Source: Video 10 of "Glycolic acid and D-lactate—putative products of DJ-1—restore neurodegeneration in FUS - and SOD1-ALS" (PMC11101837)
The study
The authors grow spinal motoneurons from iPS cells of ALS patients and healthy controls in microfluidic chambers, where axons grow through 900 µm microchannels away from the cell bodies. They test whether glycolic acid (GA) and D-lactate (DL) affect axonal organelles and other cell features in different genetic forms of ALS.

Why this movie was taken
It compares lysosomes in control, SOD1 mutant and TDP43 mutant axons, live at day 21. Lysotracker Red marks lysosomes, shown in a blue-to-white (cyan hot) colour scale. Rows, top to bottom: Ctrl Mock, SOD1 Mock, SOD1 + GA & DL, TDP43 Mock, TDP43 + GA & DL (1 mM each, 24 h, both sides; mock is water). Left column: distal channel end; right: proximal end. Each panel is one microchannel holding a bundle of typically 5–20 axons. The printed clock runs from 0.3 to 119.7 s; file frames are about 0.6 s apart. Scale bar 10 µm.

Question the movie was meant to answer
How do lysosomes move at the distal and proximal channel ends in each genotype, and does GA plus DL treatment make any difference?

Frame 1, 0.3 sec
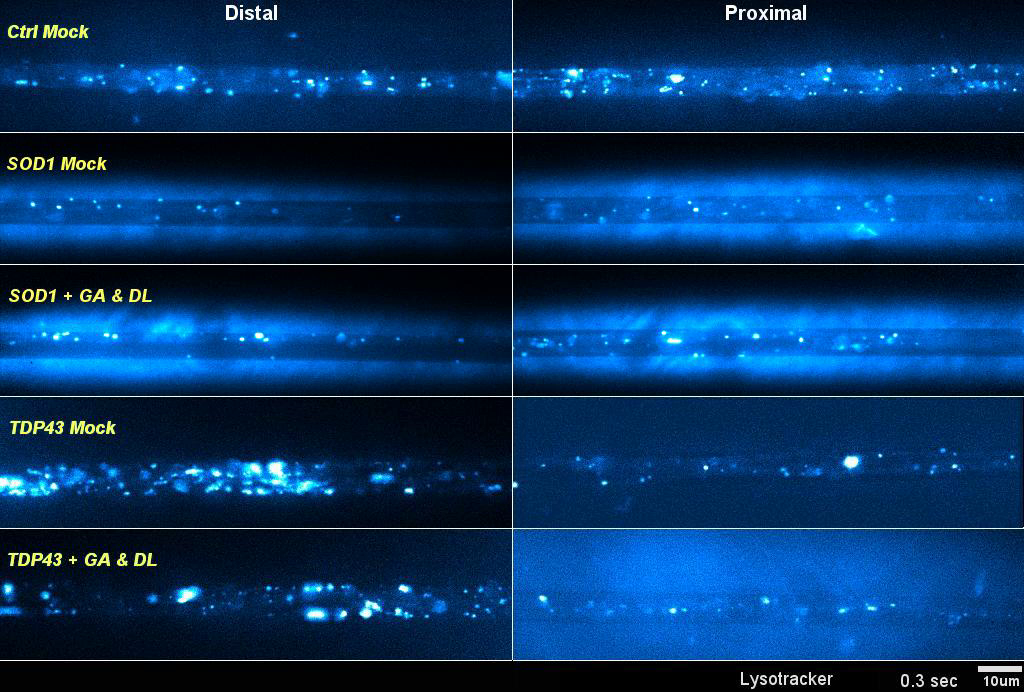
Each channel holds a bundle of motoneuron axons whose acidic organelles, lysosomes and late endosomes, trap Lysotracker because their proton pumps keep the lumen acidic. In healthy axons, microtubules point plus-end outward: kinesins carry these organelles toward the tip, while dynein hauls cargo back to the soma, where most degradation finishes. Many organelles also pause or jiggle in place. The movie asks whether SOD1 or TDP43 mutation disturbs this traffic, and whether GA plus DL, given for the previous 24 h, changes it.

At the start, control axons carry numerous, mostly small lysosomes at both channel ends, as expected of a well-supplied transport route. SOD1 axons hold fewer distinct puncta, treated or not, though the strong haze along their channels could hide dim ones. TDP43 mock axons are markedly polarised: large, bright organelles or clusters crowd the distal end, while the proximal end has sparse small puncta and one large body. This could reflect failed retrograde clearance, swelling or local build-up. Treated TDP43 axons still contain large distal bodies, but less densely packed. With one channel per condition, differing axon numbers could contribute, and a single frame cannot show which lysosomes move.

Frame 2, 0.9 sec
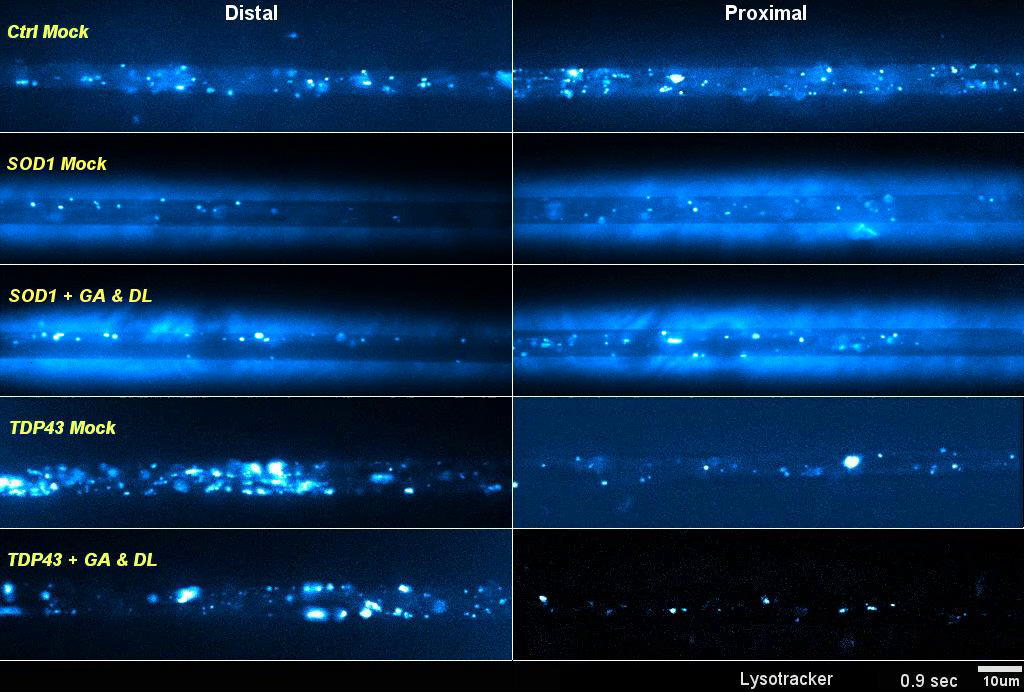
Most lysosomes hold their positions across this 0.6 s in every genotype, including the large distal bodies in TDP43 mock axons and the big proximal one. That is expected over so short an interval: in other neurons, motor-driven lysosomes typically run at about 0.5–2 µm/s, so even an active one would advance only about 0.3–1.2 µm. Many axonal lysosomes also sit paused, probably tethered or held by opposing motors. A still organelle here therefore need not be blocked, and no genotype or treatment difference in transport can be read yet.

The haze around the proximal treated TDP43 axons vanishes while their brighter lysosomes stay in place. Organelles do not lose or gain acidity across a whole channel like that, so this is a display or background-correction change, not a drug response. Brightness and faint puncta in that panel should not be compared between these two times.

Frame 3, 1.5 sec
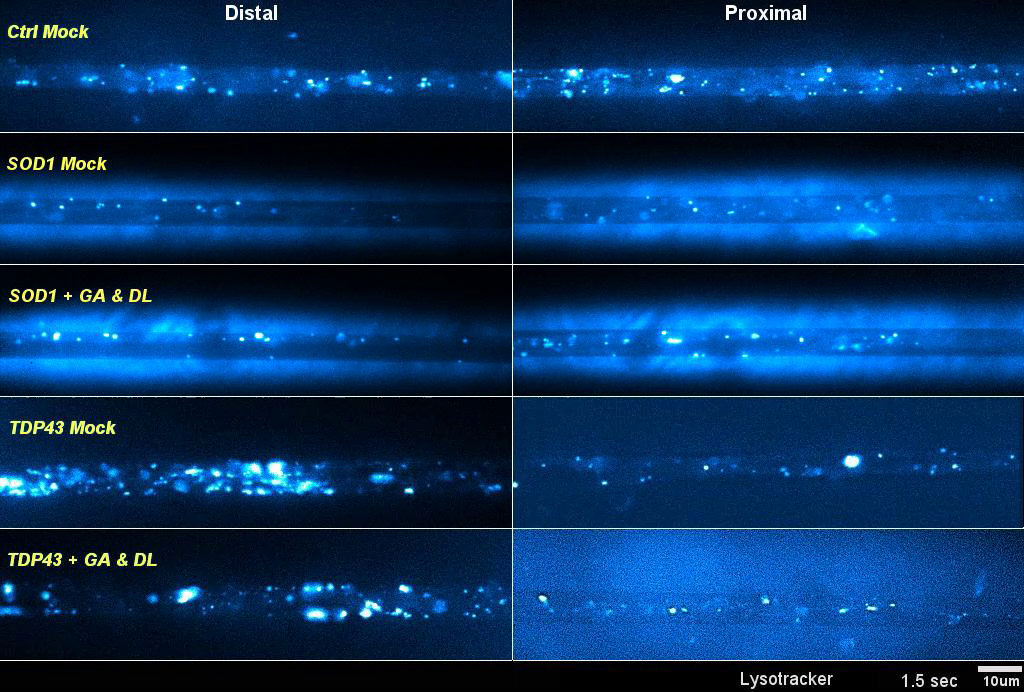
Most lysosomes remain parked in all five conditions, so the stationary pool dominates at both channel ends, in control axons as well as mutant ones. A small mobile pool is already separating from it: over the 1.2 s seen so far, a few control distal lysosomes and one or two SOD1 distal ones advance by about 1–2 µm, the range expected of an organelle running at the speeds reported in other neurons. The large distal TDP43 bodies keep their places and spacing. The held organelles are probably tethered or caught between opposing kinesin and dynein. Since most control lysosomes pause too, stillness alone does not yet mark a transport defect, and GA plus DL shows no visible effect on movement over this interval.

The haze around the proximal treated TDP43 axons returns while the same lysosomes stay in place, which supports the earlier reading of a display change rather than a swing in organelle acidity.

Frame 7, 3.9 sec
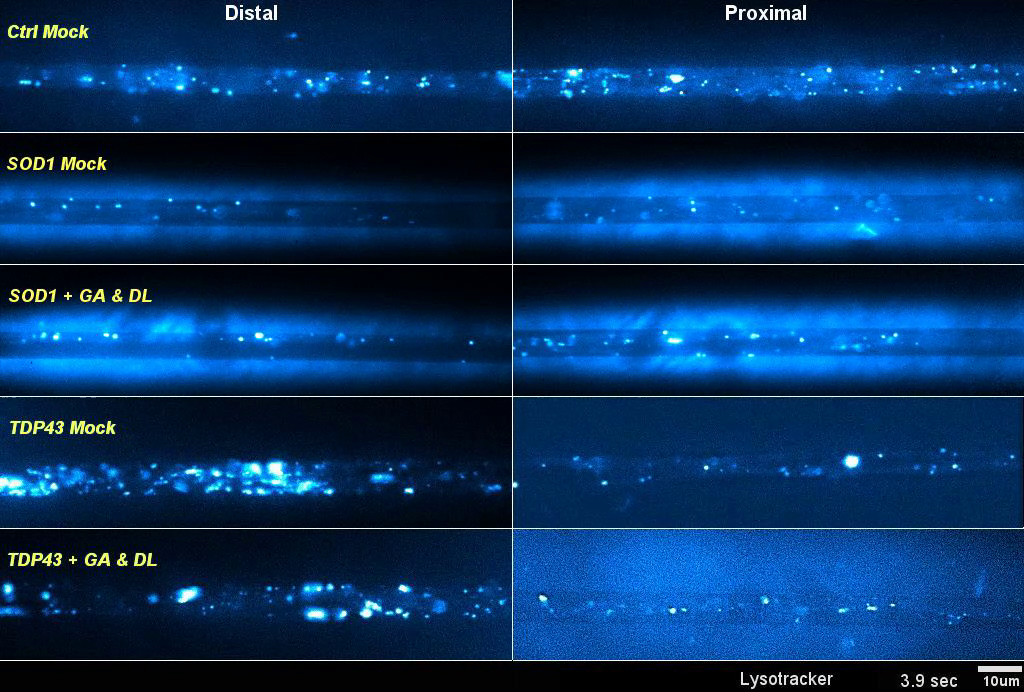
A small mobile pool of lysosomes now stands out from the parked majority in control and SOD1 axons alike. In control axons, several distal lysosomes and at least two proximal ones move about 2–4 µm over 2.4 s, nearly all away from the proximal side. In SOD1 mock axons, one small distal lysosome advances about 3–4 µm toward the proximal side while another, farther in, moves about 2 µm the other way. Small proximal puncta shift 1.5–2.5 µm, and treated SOD1 axons show one distal lysosome moving about 1.5 µm. These speeds, about 0.6–1.5 µm/s, fit motor-driven runs. In this group's published tracking convention the panels' proximal side points to the soma (PMC6233479), so inward shifts are probably dynein-driven and outward ones kinesin-driven, though the movie itself does not mark this.

The large distal TDP43 bodies, treated or not, stay put. Tethering, crowding or too little motor force for their size could all hold them, so GA plus DL shows no visible release yet.

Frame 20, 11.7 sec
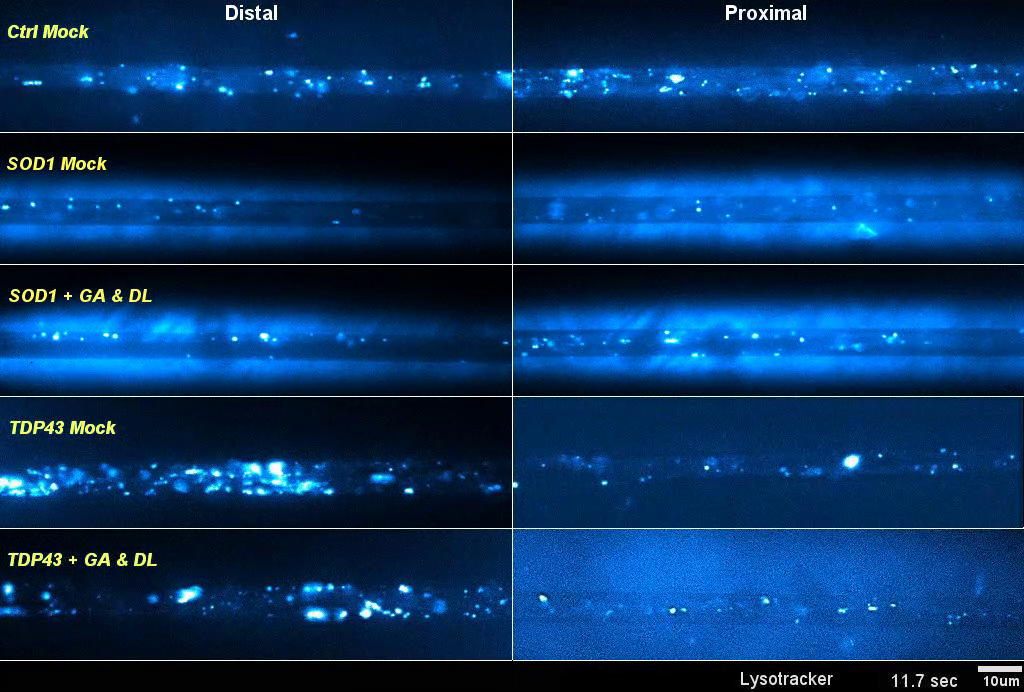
Control and SOD1 axons both sustain long lysosome runs now. In treated SOD1 axons, one small distal lysosome travels about 7–8 µm in 7.8 s, always toward the proximal side, near 1 µm/s; proximally, another enters and moves the same way. In distal SOD1 mock axons, one small lysosome covers about 12 µm inward and another about 11 µm outward, both near 1.5 µm/s. That persistence fits motors pulling along microtubules far better than diffusion, with dynein probably driving the inward runs and kinesin the outward one, if the panels are oriented as assumed.

Control axons are just as active: a bright distal lysosome leaves a parked one and runs about 9 µm, and a proximal one covers about 8 µm near 1 µm/s, both away from the proximal side. Mutant SOD1, with or without GA plus DL, therefore still supports transport, but so does the control.

The large distal TDP43 bodies keep their positions, with or without treatment. Nearly 12 s without net displacement makes a brief pause less likely and stable tethering, crowding or stalled transport more plausible.

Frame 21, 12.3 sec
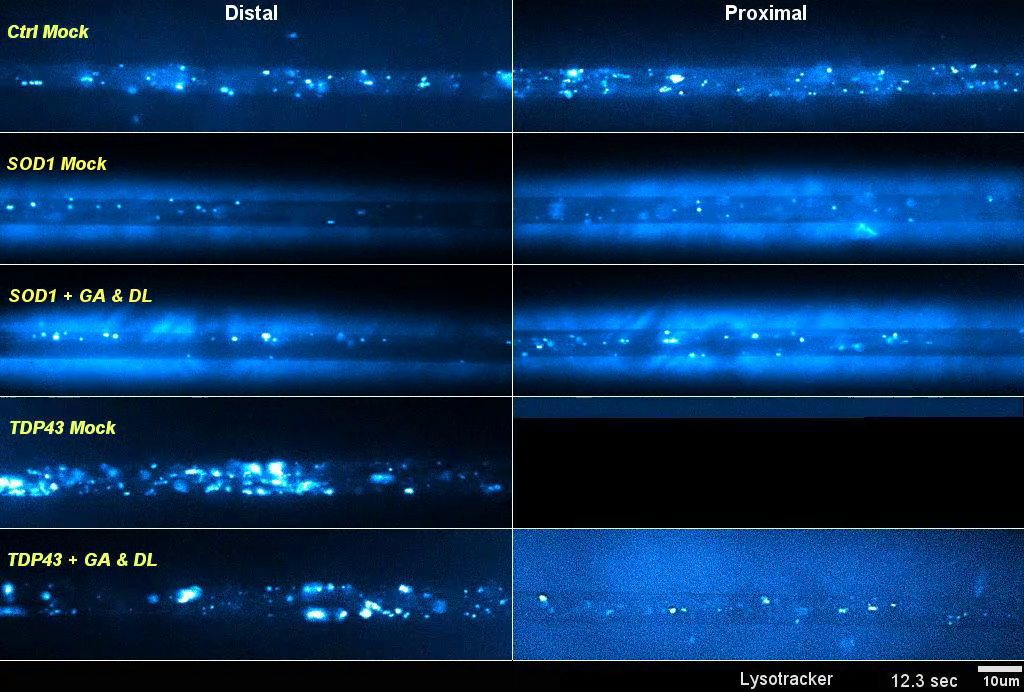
Most lysosomes stay parked over this 0.6 s, including the large distal TDP43 bodies, treated or not, so the stationary pool still dominates. In distal SOD1 mock axons, two small lysosomes are moving in opposite directions. The one going outward shifts a little over 1 µm, at about 2 µm/s, continuing the run already under way, while a fainter, blurred neighbour it has just passed moves about 1 µm toward the proximal side. If the panels are oriented as assumed, kinesin-driven outward and dynein-driven return traffic are both running in this bundle. In control axons, lysosomes already running away from the proximal side gain roughly another 0.7 µm at each end, so they too keep their motors engaged.

The proximal TDP43 mock lysosomes have not lost acidity or left: almost the whole panel, background included, goes black at a straight edge, so this is missing image data. Their transport cannot be judged here. GA plus DL shows no new effect on movement.

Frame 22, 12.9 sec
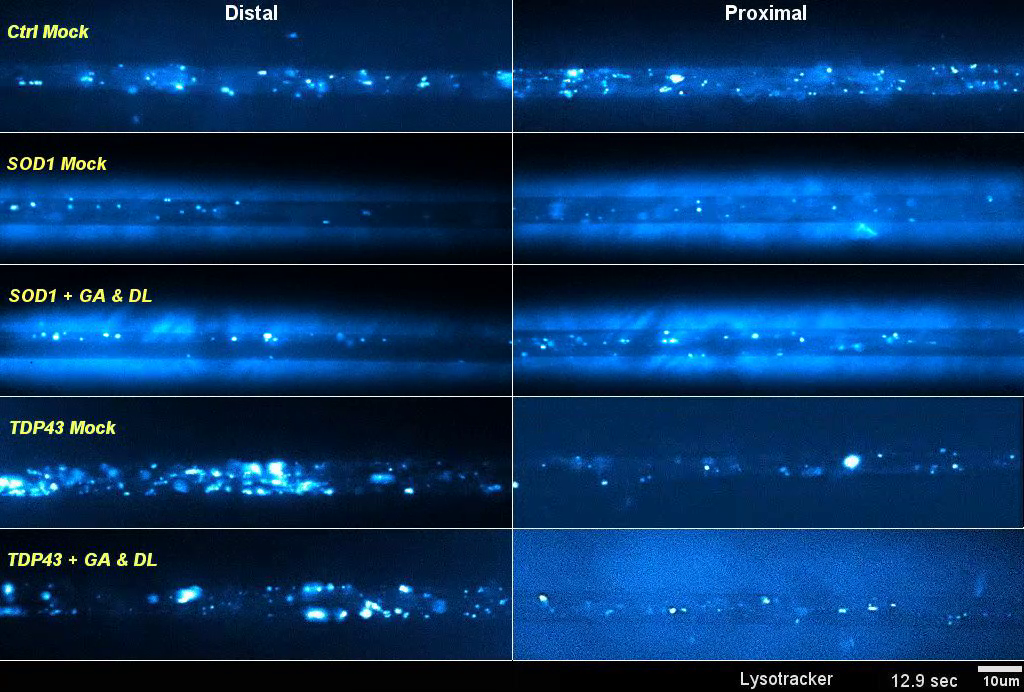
In the distal SOD1 mock axons, the two oppositely moving lysosomes continue as directional cargo. The small one steps about another 1 µm away from the proximal side, and its fainter neighbour moves about 1 µm the other way, both near 2 µm/s. Their continued separation in opposite directions argues against drift of the whole bundle. If the panels are oriented as assumed, kinesin is probably carrying one outward while dynein returns the other, so SOD1 mutation does not abolish either route here. Control axons also keep a few lysosomes running outward at both ends, by roughly another 0.7 µm.

Lysosomes in the proximal TDP43 mock axons are visible again, including the large bright body, confirming that the blackout was missing data. Without the preceding frame, their motion over this interval cannot be measured. Most other lysosomes stay parked, including the large distal TDP43 bodies with or without GA plus DL, so no treatment effect on movement is evident.

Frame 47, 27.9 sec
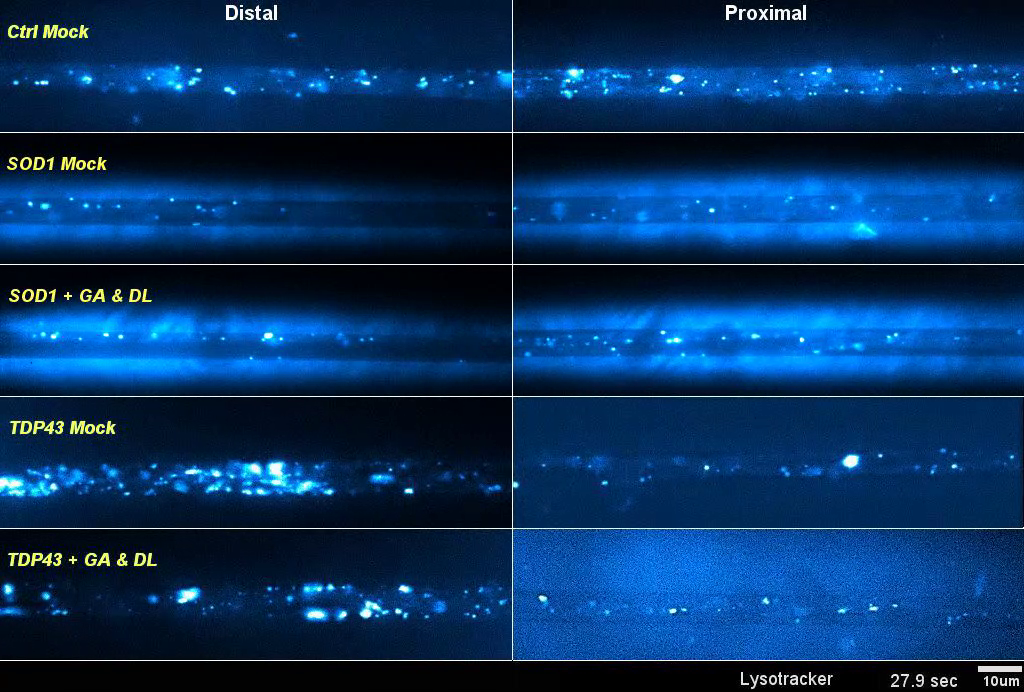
Control and SOD1 axons both carry lysosomes over tens of micrometres in this interval. In control axons, one bright distal lysosome covers about 15 µm near 1 µm/s and stops; at about 17–18 s a second leaves a parked neighbour and runs about 26 µm in 10 s, near 2.5 µm/s. Proximally, two others cover about 16 µm each. All move away from the proximal side, as expected for kinesin if the panels are oriented as assumed.

In distal SOD1 mock axons, the outward lysosome runs about 29 µm farther and its inward counterpart about 28 µm, both near 1.9 µm/s, while a bright newcomer pauses and then restarts inward. Proximally, one bright lysosome leaves its close neighbour and creeps about 3 µm in the inward direction, a slow, interrupted run perhaps held back by tethers or opposing kinesin. In treated SOD1 axons, a proximal lysosome runs about 16 µm inward.

The large distal TDP43 bodies stay in place for nearly 28 s, treated or not, which strengthens the case for stable retention.

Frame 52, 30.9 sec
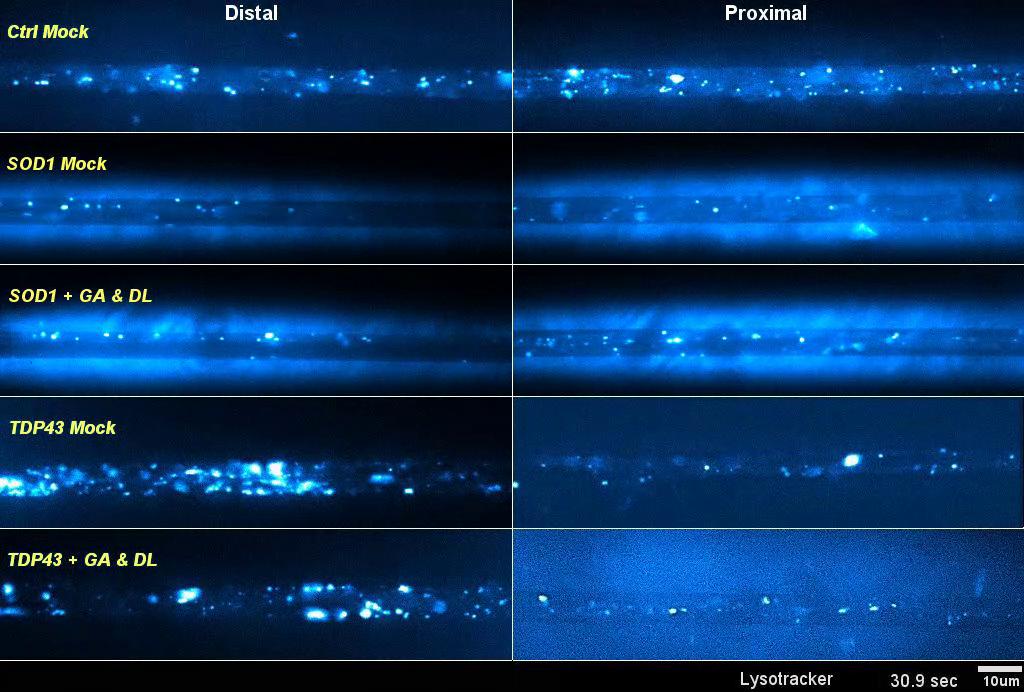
SOD1 mutant axons again carry lysosomes in both directions. In distal SOD1 mock axons, the bright lysosome that had paused advances about 4.5 µm toward the proximal side in 3 s, passing parked neighbours without reversing. Its average near 1.5 µm/s and steady steps point to a motor run, probably dynein-driven if the panels are oriented as assumed. The fainter, elongated organelle already running outward travels about 6 µm more, near 2 µm/s, as expected for kinesin. These bundles still have usable tracks and both motor activities, although sparse cargo cannot show whether flux is normal.

Control axons keep pace: the fast distal lysosome gains about 6 µm outward in the same 3 s, near 2 µm/s, among neighbours that hold their places. The proximal SOD1 mock lysosome creeps less than 1 µm farther, so its slow, possibly hindered movement continues. In treated SOD1 axons, one proximal lysosome moves about 2 µm, among mostly parked ones. The large TDP43 bodies, treated or not, hold their places, so GA plus DL again shows no visible mobilising effect on them.

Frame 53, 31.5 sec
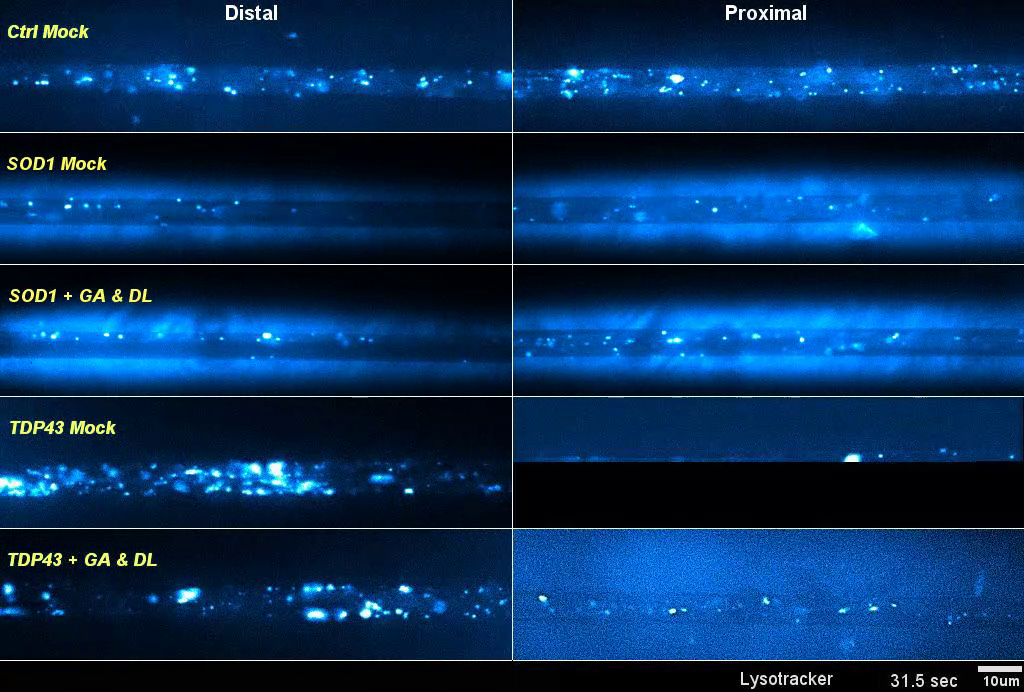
The SOD1 mock axons keep running lysosomes both ways. In the distal bundle, the bright punctum advances a little under 1 µm toward the proximal side, at just over 1 µm/s, similar to its recent average. The fainter outward organelle moves about 1–1.5 µm the opposite way, near 2 µm/s, and a dimmer lysosome nearer the axon tips also steps about 1 µm inward. Most nearby puncta stay parked. Continued movement in fixed directions supports processive motors, probably dynein for the inward cargo and kinesin for the outward one, if the panels are oriented as assumed.

In control axons, the fast distal lysosome takes another outward step of about 1 µm, with a few others moving the same way. Treated SOD1 axons show at most sub-micrometre shifts, within the range of jiggling. The large distal TDP43 bodies remain held with or without GA plus DL, so no mobilising effect appears.

Most proximal TDP43 mock lysosomes are hidden by another image dropout with a straight edge, not lost; the visible part of the large body and its small neighbour have not moved.

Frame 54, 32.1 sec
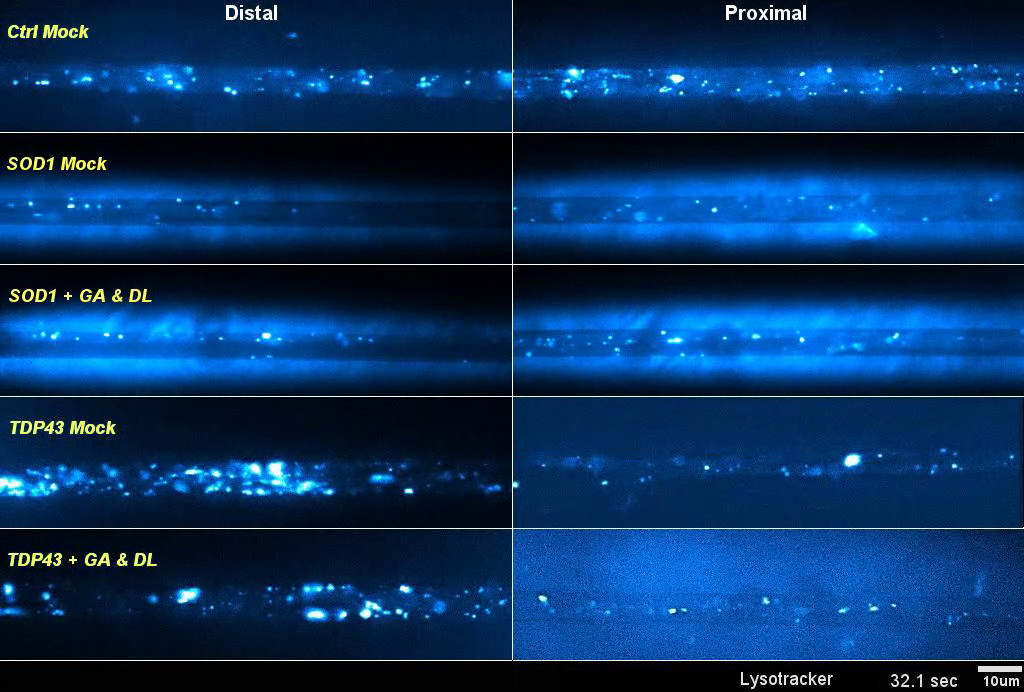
Most lysosomes are at rest over this 0.6 s, but the running ones in control and SOD1 axons do not stop. In distal SOD1 mock axons, the bright punctum I have been following inward gains a little under 1 µm, about the same as in its previous step, so there is no sign yet of a pause. The dimmer inward lysosome behind it also steps about 1 µm, and the outward organelle moves on by slightly more than 1 µm. In control axons, the fast distal lysosome and several neighbours take further outward steps of about 0.5–1 µm or more. Motors are therefore still engaged in both genotypes. The slow proximal SOD1 mock lysosome shows no measurable advance.

Treated SOD1 lysosomes keep their places and spacing, with only slight shifts. The large distal TDP43 bodies also stay put, with or without GA plus DL, so treatment still shows no mobilising effect.

Proximal TDP43 mock lysosomes reappear as the image data return. The large body and its small neighbour, both partly visible during the dropout, have not moved; motion of the others cannot be judged across this step.

